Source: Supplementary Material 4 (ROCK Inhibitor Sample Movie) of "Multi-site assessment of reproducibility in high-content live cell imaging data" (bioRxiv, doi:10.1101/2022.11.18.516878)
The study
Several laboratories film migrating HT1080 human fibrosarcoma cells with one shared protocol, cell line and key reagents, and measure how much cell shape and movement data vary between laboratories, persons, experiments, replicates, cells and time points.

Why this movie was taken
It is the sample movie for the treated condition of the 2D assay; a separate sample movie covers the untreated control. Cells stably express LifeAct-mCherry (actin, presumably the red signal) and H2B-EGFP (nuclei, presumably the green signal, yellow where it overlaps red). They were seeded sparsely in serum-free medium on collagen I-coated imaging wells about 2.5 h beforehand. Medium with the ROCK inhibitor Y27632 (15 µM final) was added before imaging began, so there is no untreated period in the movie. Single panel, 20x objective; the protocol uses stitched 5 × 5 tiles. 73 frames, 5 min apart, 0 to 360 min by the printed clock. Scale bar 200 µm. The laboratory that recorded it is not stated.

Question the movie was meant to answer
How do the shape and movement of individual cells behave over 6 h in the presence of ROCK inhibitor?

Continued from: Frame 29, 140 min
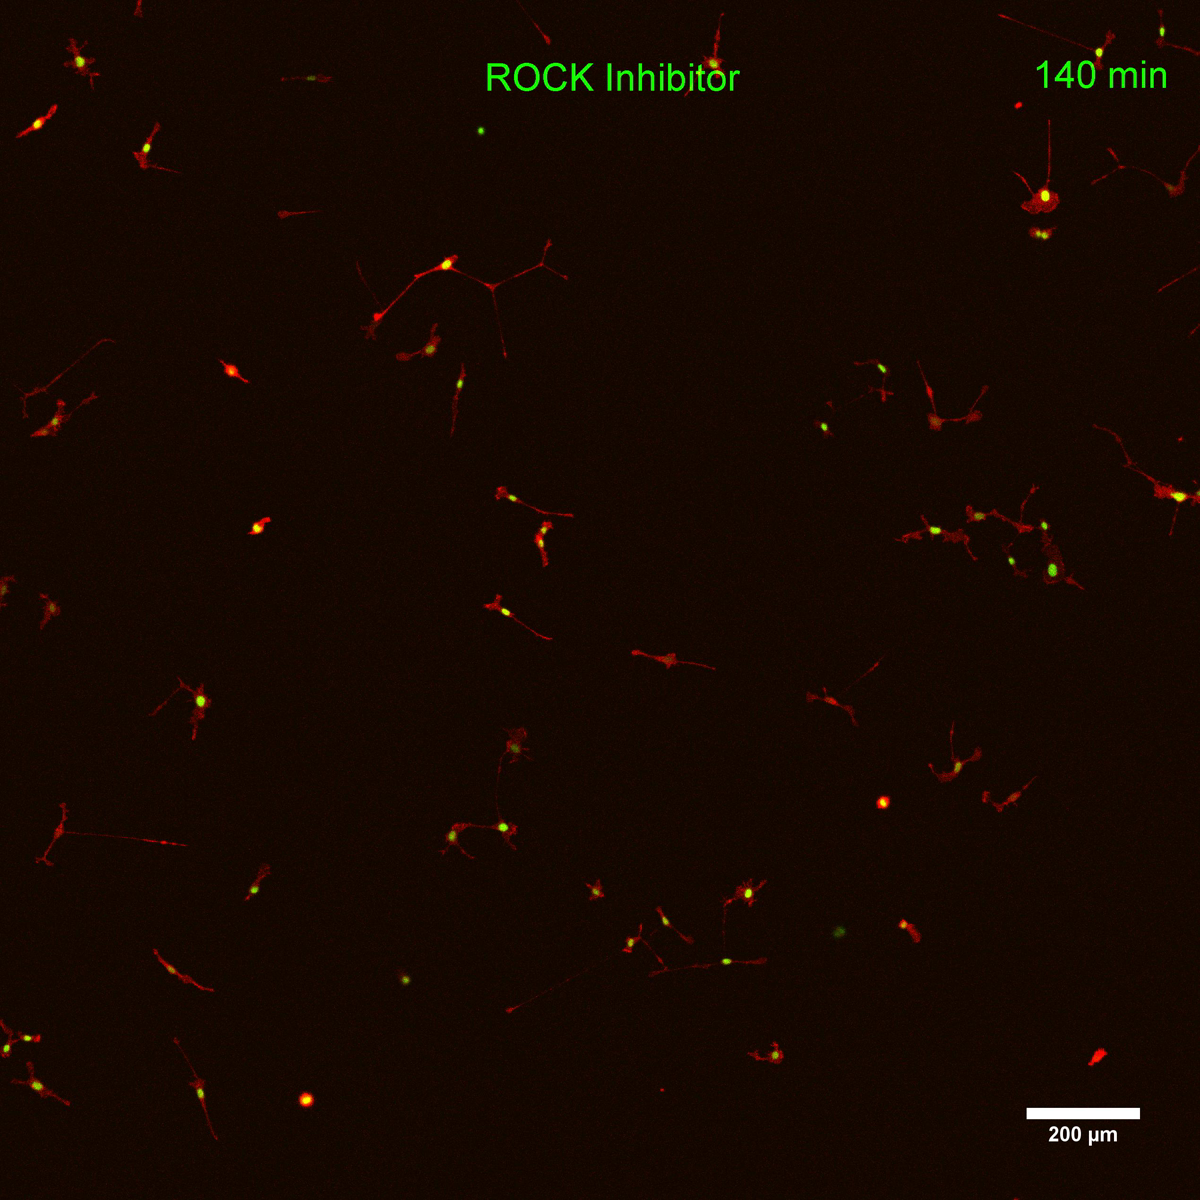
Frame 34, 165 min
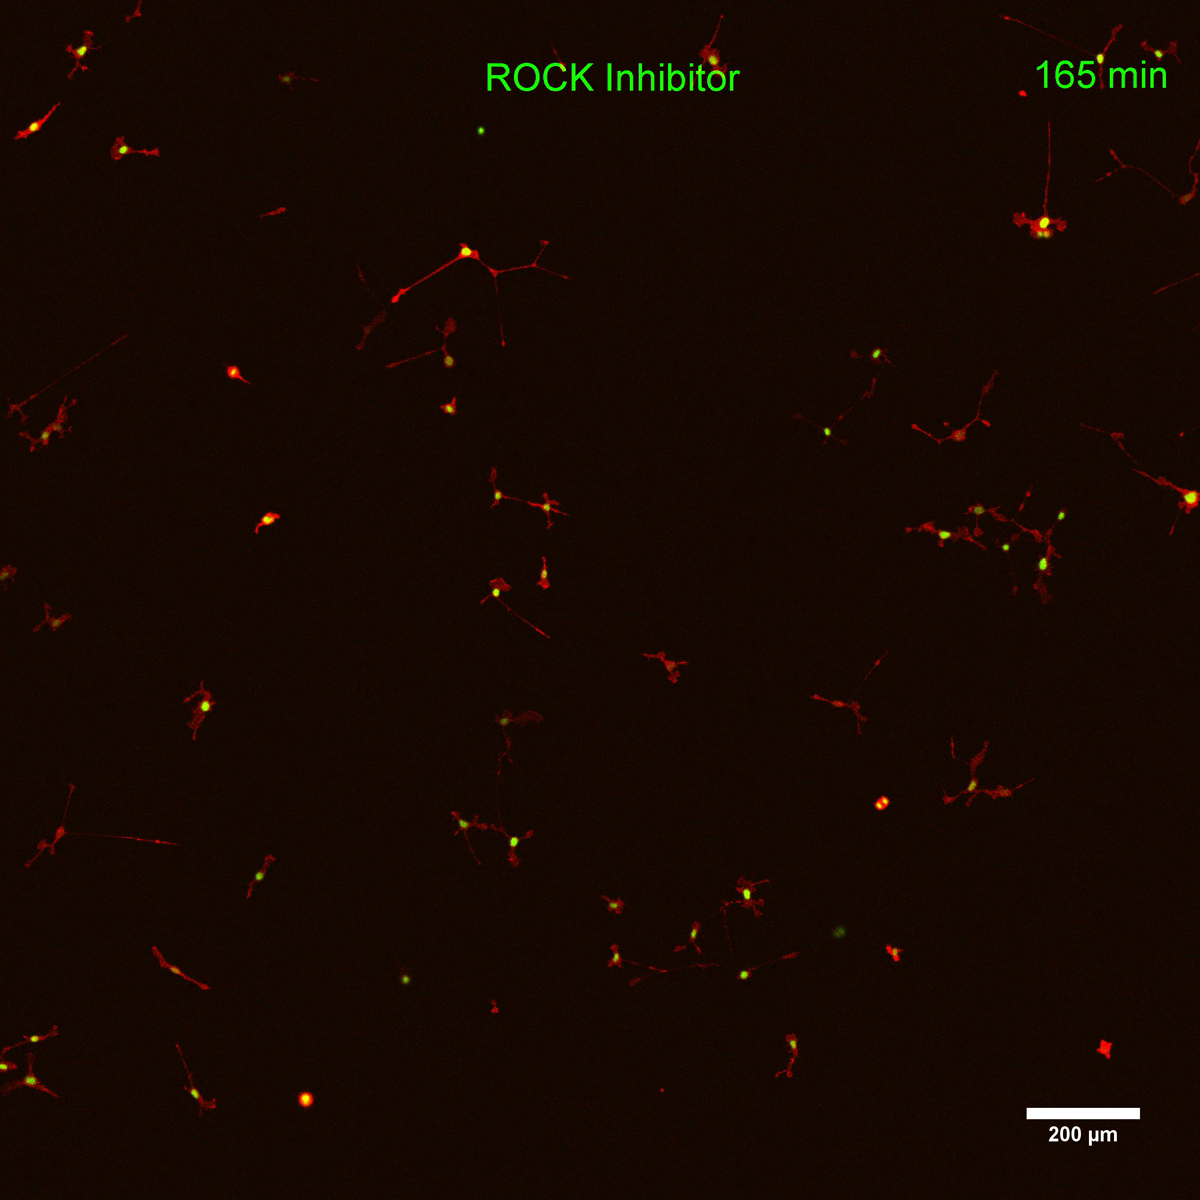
Retraction is now redirecting some cells. The double-ended cell steadily withdraws one bright end by about 50 µm, and its nucleus shifts about 35-40 µm toward the branched side. Its withdrawing end slides off a dim LifeAct-positive piece without visible H2B. That piece is the tail base abandoned by the weakly labelled cell at about 115 min, so the bright arm retracts whole rather than tearing. The piece still spreads broad, changing edges 50 min after losing its nucleus. The opposite arms hold, so this is a tilt in the stalemate rather than a settled direction. Another cell pulls in an arm about 100 µm long within 10-15 min, extends a new one on a different side and moves its body about 45-50 µm. Weakened contraction thus still permits repolarisation.

A fast-moving cell advances about 45 µm until it meets a paired neighbour, yet its tail tip holds and the tail lengthens. Elsewhere a long process breaks, leaving a compact tip that moves about 30 µm outward.

One mitotic sphere splits its H2B by 165 min; another remains round, perhaps delayed or dying. The daughter pair that split at about 120 min separates from about 25 to 120 µm, each nucleus with its own protrusions. One of these daughters spreads onto the long process of an unrelated cell at about 150 min and stays joined to it.

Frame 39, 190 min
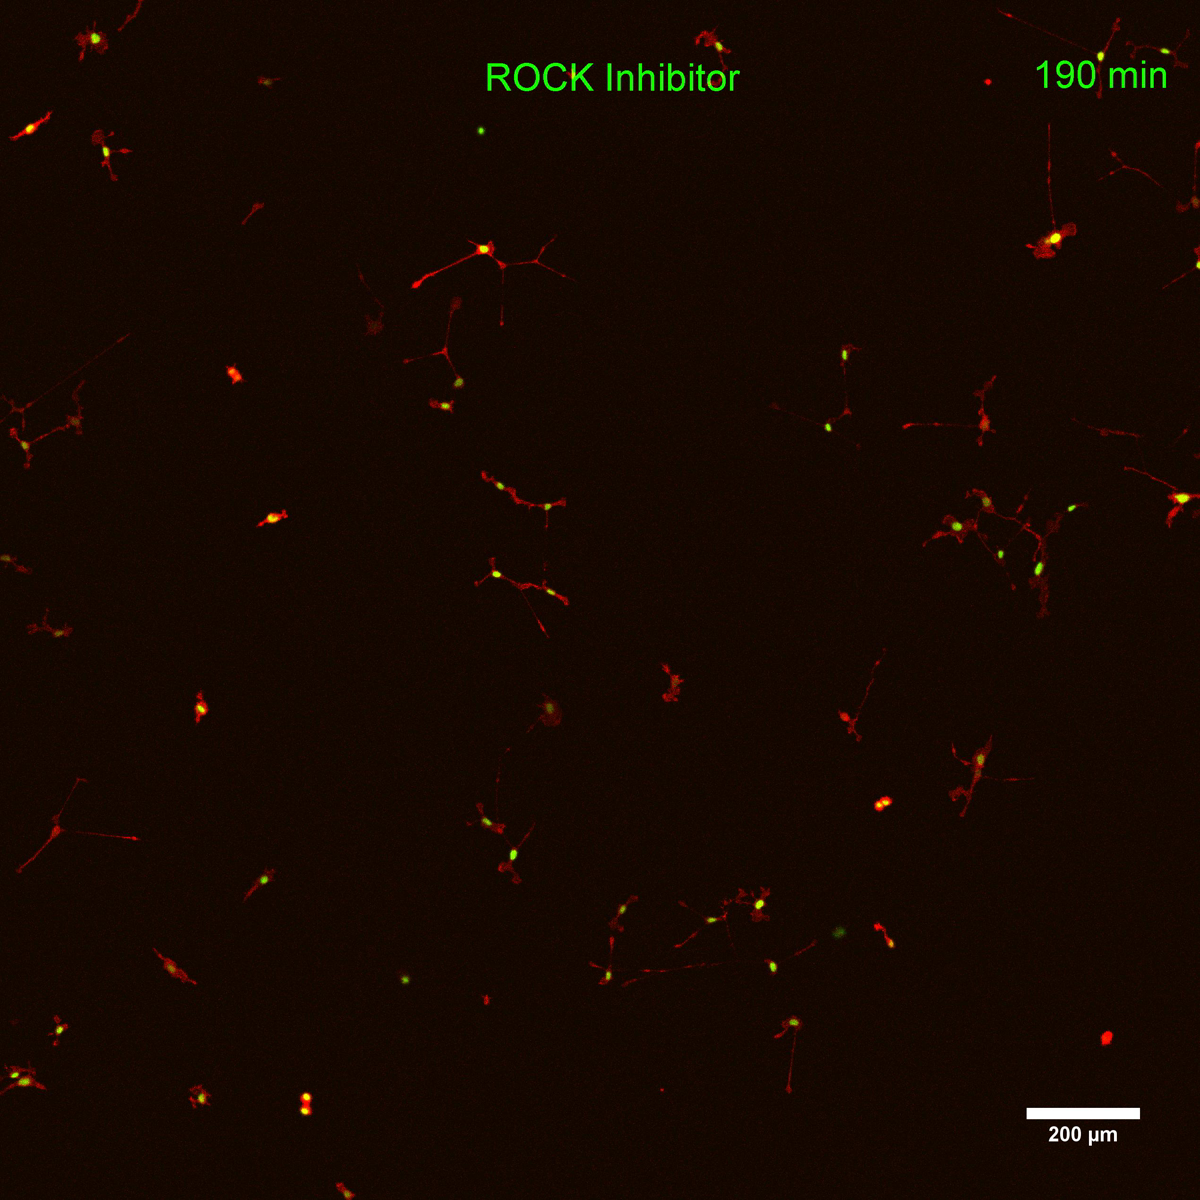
Mitosis under ROCK inhibition can be slow yet still go through. The sphere I called delayed or dying separates its H2B into two masses between 165 and 175 min, after at least 75 min round, so it was alive and held in a long mitosis; weak cortical tension may slow spindle positioning, though this is a guess. A second rounded cell, still holding thin tails, separates its H2B between 175 and 180 min, after about 40 min. The pair that split earlier remains compact and touching. An armed cell nearly rounds up around a bar-like H2B signal, probably metaphase.

Among crawling cells, the front spreads first and the nucleus catches up in a burst. One dim cell's nucleus moves about 80 µm into its existing broad front, mostly in the last 10 min, while its thin rear process stays behind; residual contraction or frontward pulling could drive this. Another cell collapses a tail about 80 µm long to a compact form at about 180-185 min.

The double-ended cell's tilt persists: its bright end withdraws another 40-50 µm and its nucleus shifts about 30 µm toward the branched arms, favouring a slowly resolving tug-of-war.

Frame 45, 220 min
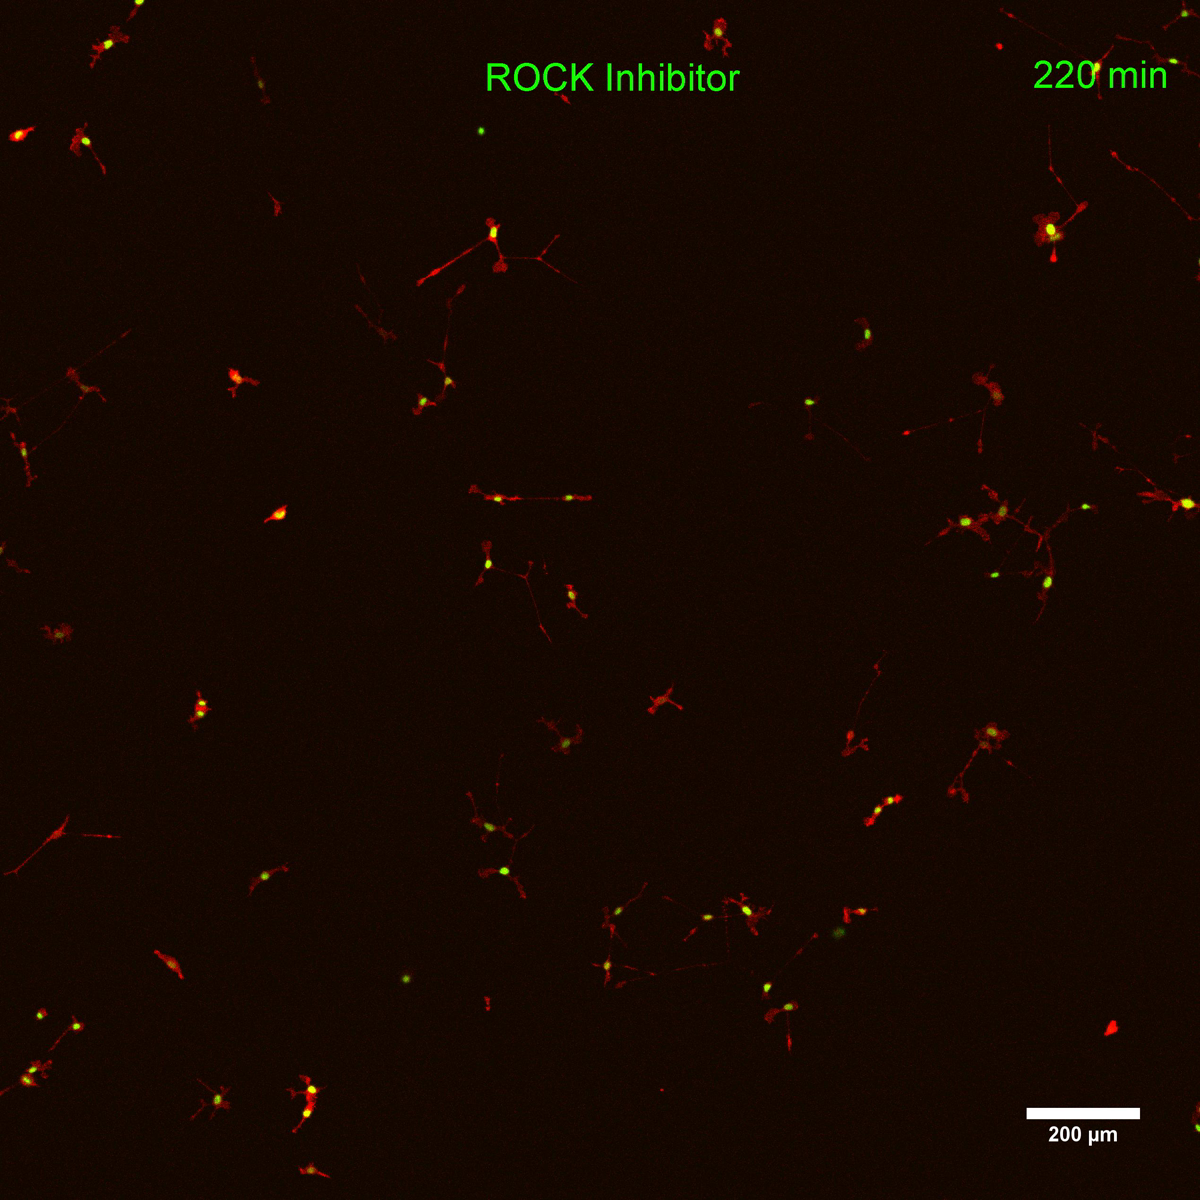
Several cells are leaving mitosis and turning into crawlers, apparently using traction to move away from their sisters. Two pairs of compact daughters respread in opposite directions: one pair stretches steadily into a chain about 75 µm long, while the other widens its nuclear spacing from about 20 to 40 µm and sprouts arms. The metaphase cell draws in its arms until it is nearly round at 200-205 min, splits its H2B by 210 min, and its daughters, about 18 µm apart, already put out small protrusions. The pair that split at 175-180 min goes the other way: its nuclei close to about 10 µm within what looks like one spreading body.

Cells that have merely met also pull on each other. The daughter that attached to an unrelated cell at about 150 min is still joined to it; the link straightens and thins as their nuclei draw apart from about 90 to 125 µm, which suggests tension in an adhesive tether rather than a division bridge. Its sister makes contact with another unrelated cell at about 185-190 min and loses that link by 215 min, then shortens abruptly.

The double-ended cell's tilt stalls: its bright end holds, a branch about 100 µm long withdraws, and its nucleus moves about 35 µm toward a new lobe, away from both arms.

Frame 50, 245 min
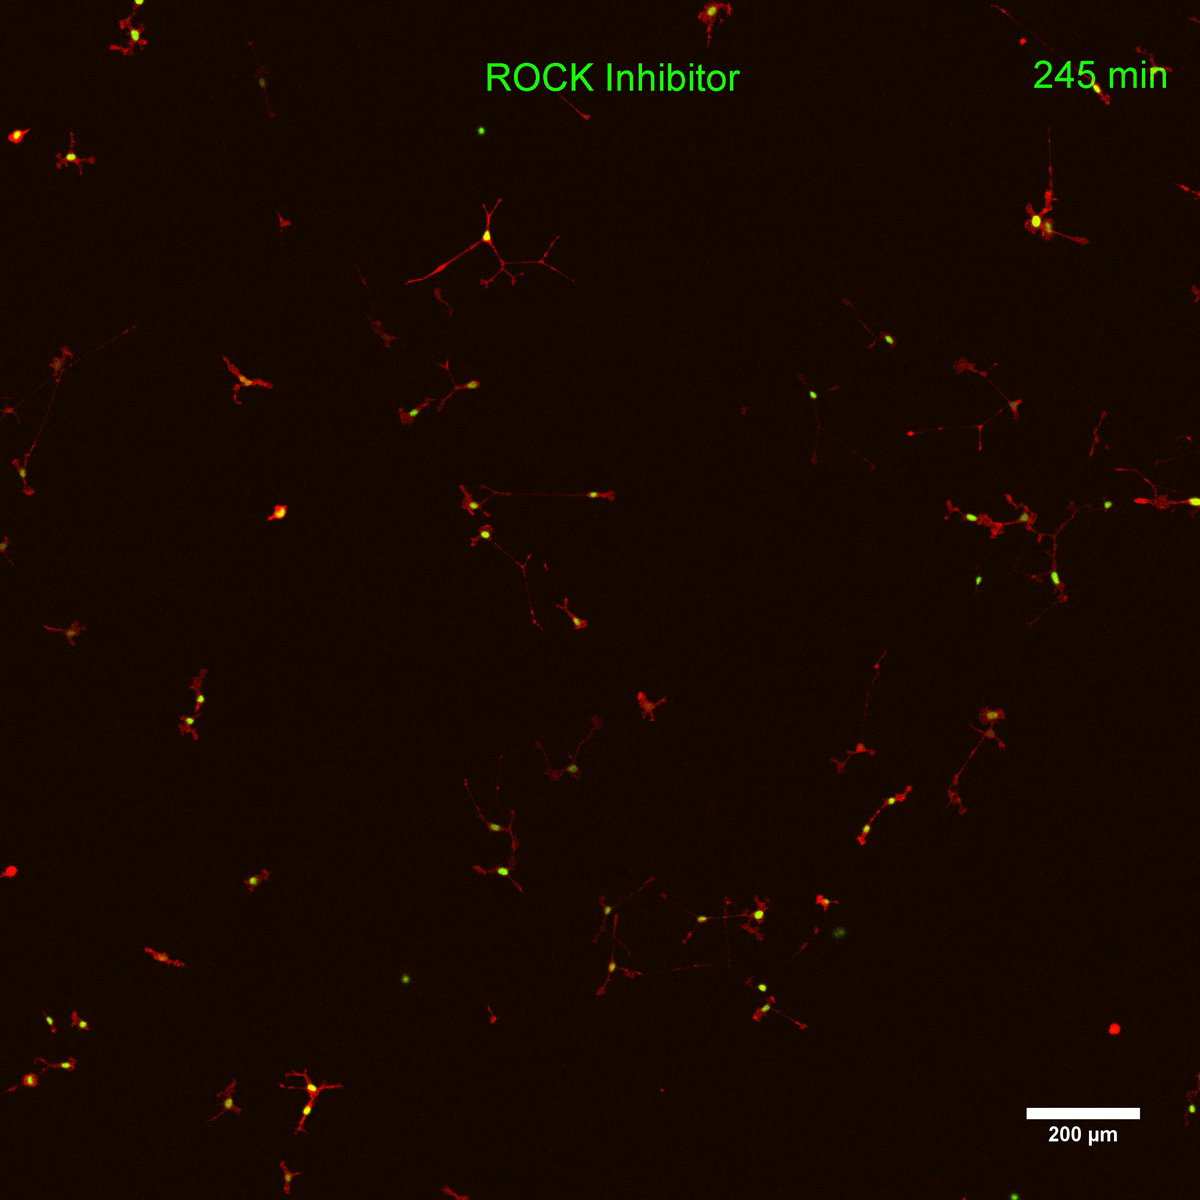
Traction between joined cells now draws their connections out further, whether or not they are sisters. In the unrelated pair that met at about 150 min, the nuclei move from about 125 to 210 µm apart while the thread stays straight and thin. Two crawlers can thus pull a contact into a long adhesive tether, so a thread alone does not mark an unsevered division bridge. Among true sisters, the chain-like pair stretches its nuclear spacing from about 30 to 70 µm. The daughters of the nearly rounded metaphase cell part from about 20 to 45 µm and each spread, but the pair from the long mitosis holds at about 40 µm, joined by a broad neck, while its arms lengthen.

Strong shortening also persists: a spindle with long processes collapses within about 10 min toward its leading tip and becomes a bright sphere. This may be mitotic entry or loss of adhesion; its H2B is too dim to tell. Elsewhere a process breaks, leaving an actin-rich piece behind as its cell's nucleus moves about 45 µm away.

The double-ended cell's new lobe has not won: it thins into a forked arm, adding another competing pull.

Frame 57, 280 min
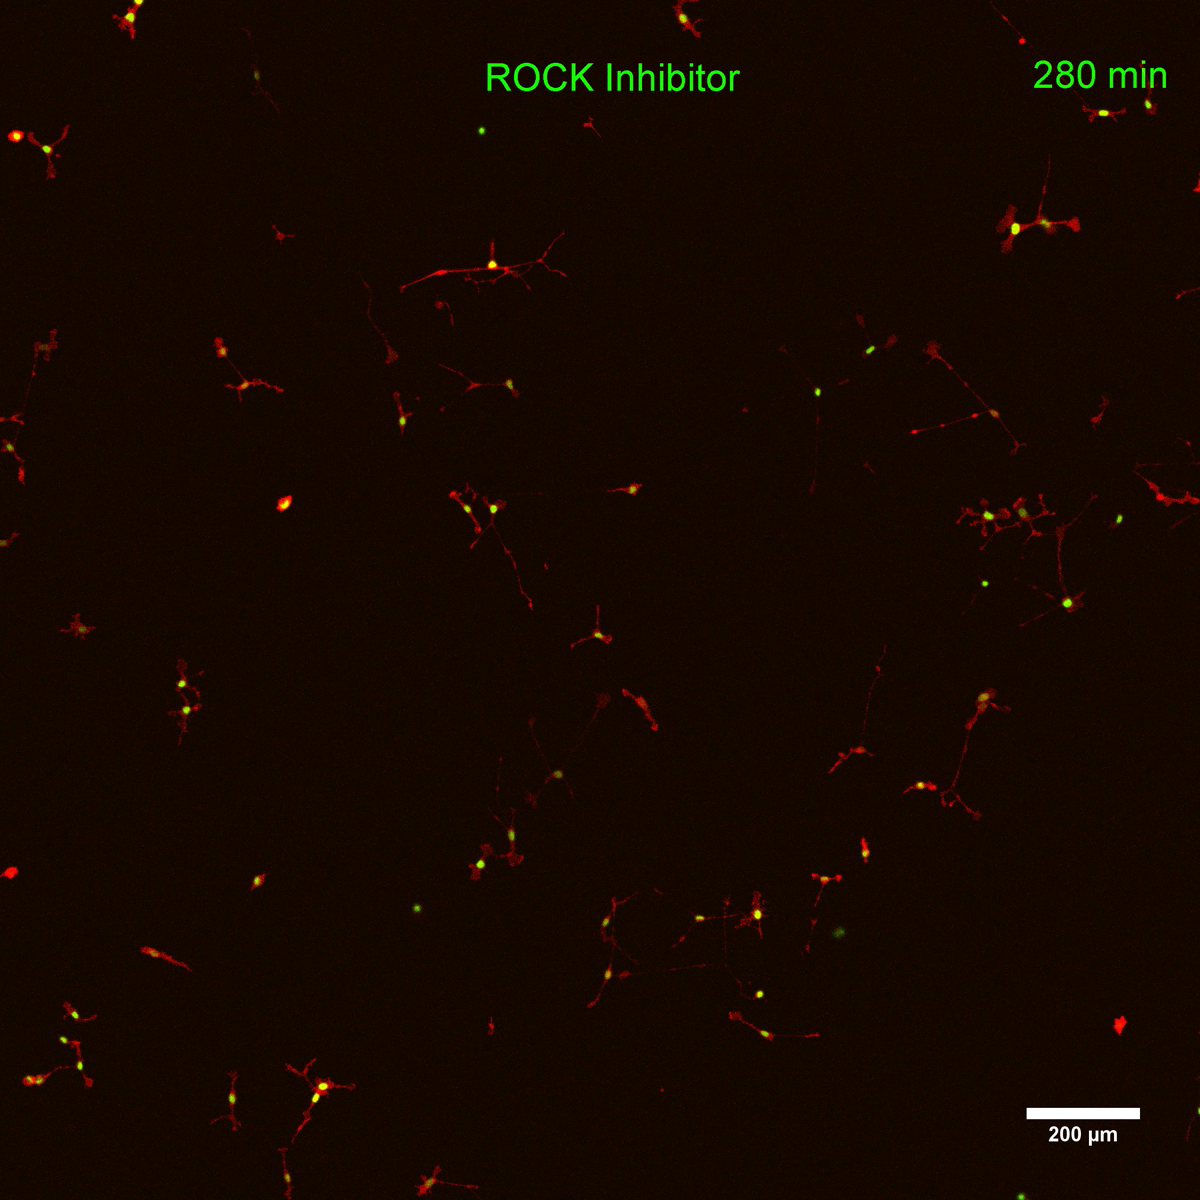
Competing arms now show that they are under tension, because cells straighten when one pull weakens. The double-ended cell's lateral arm draws back by about 70 µm. Its nucleus then shifts about 50 µm, mostly between 275 and 280 min, onto the line between the remaining arms. That arm had been holding the body out of line; adhesion failure probably let residual myosin tension or elastic recoil pull it straight. A dim three-armed cell behaves similarly: its bent upper arm is nearly straight by 270 min, and its body moves about 40 µm.

Connections are also giving way. The tether between the two unrelated cells fades and parts at about 260-270 min; one partner shortens to a compact form and moves on, bringing the nuclei about 290 µm apart. The chain-like sisters lose their visible link by about 250-255 min as their nuclear spacing grows from about 70 to 155 µm, either by late abscission or by rupture of a tether.

Other sisters take different courses. The pair that split at 175-180 min emerges from its single-looking body and crawls about 70 µm apart, drawing out a thin thread. The pair from the long mitosis instead draws its nuclei in from about 40 to 24 µm.

One LifeAct-bright sphere becomes lobed, from either respreading or blebbing.

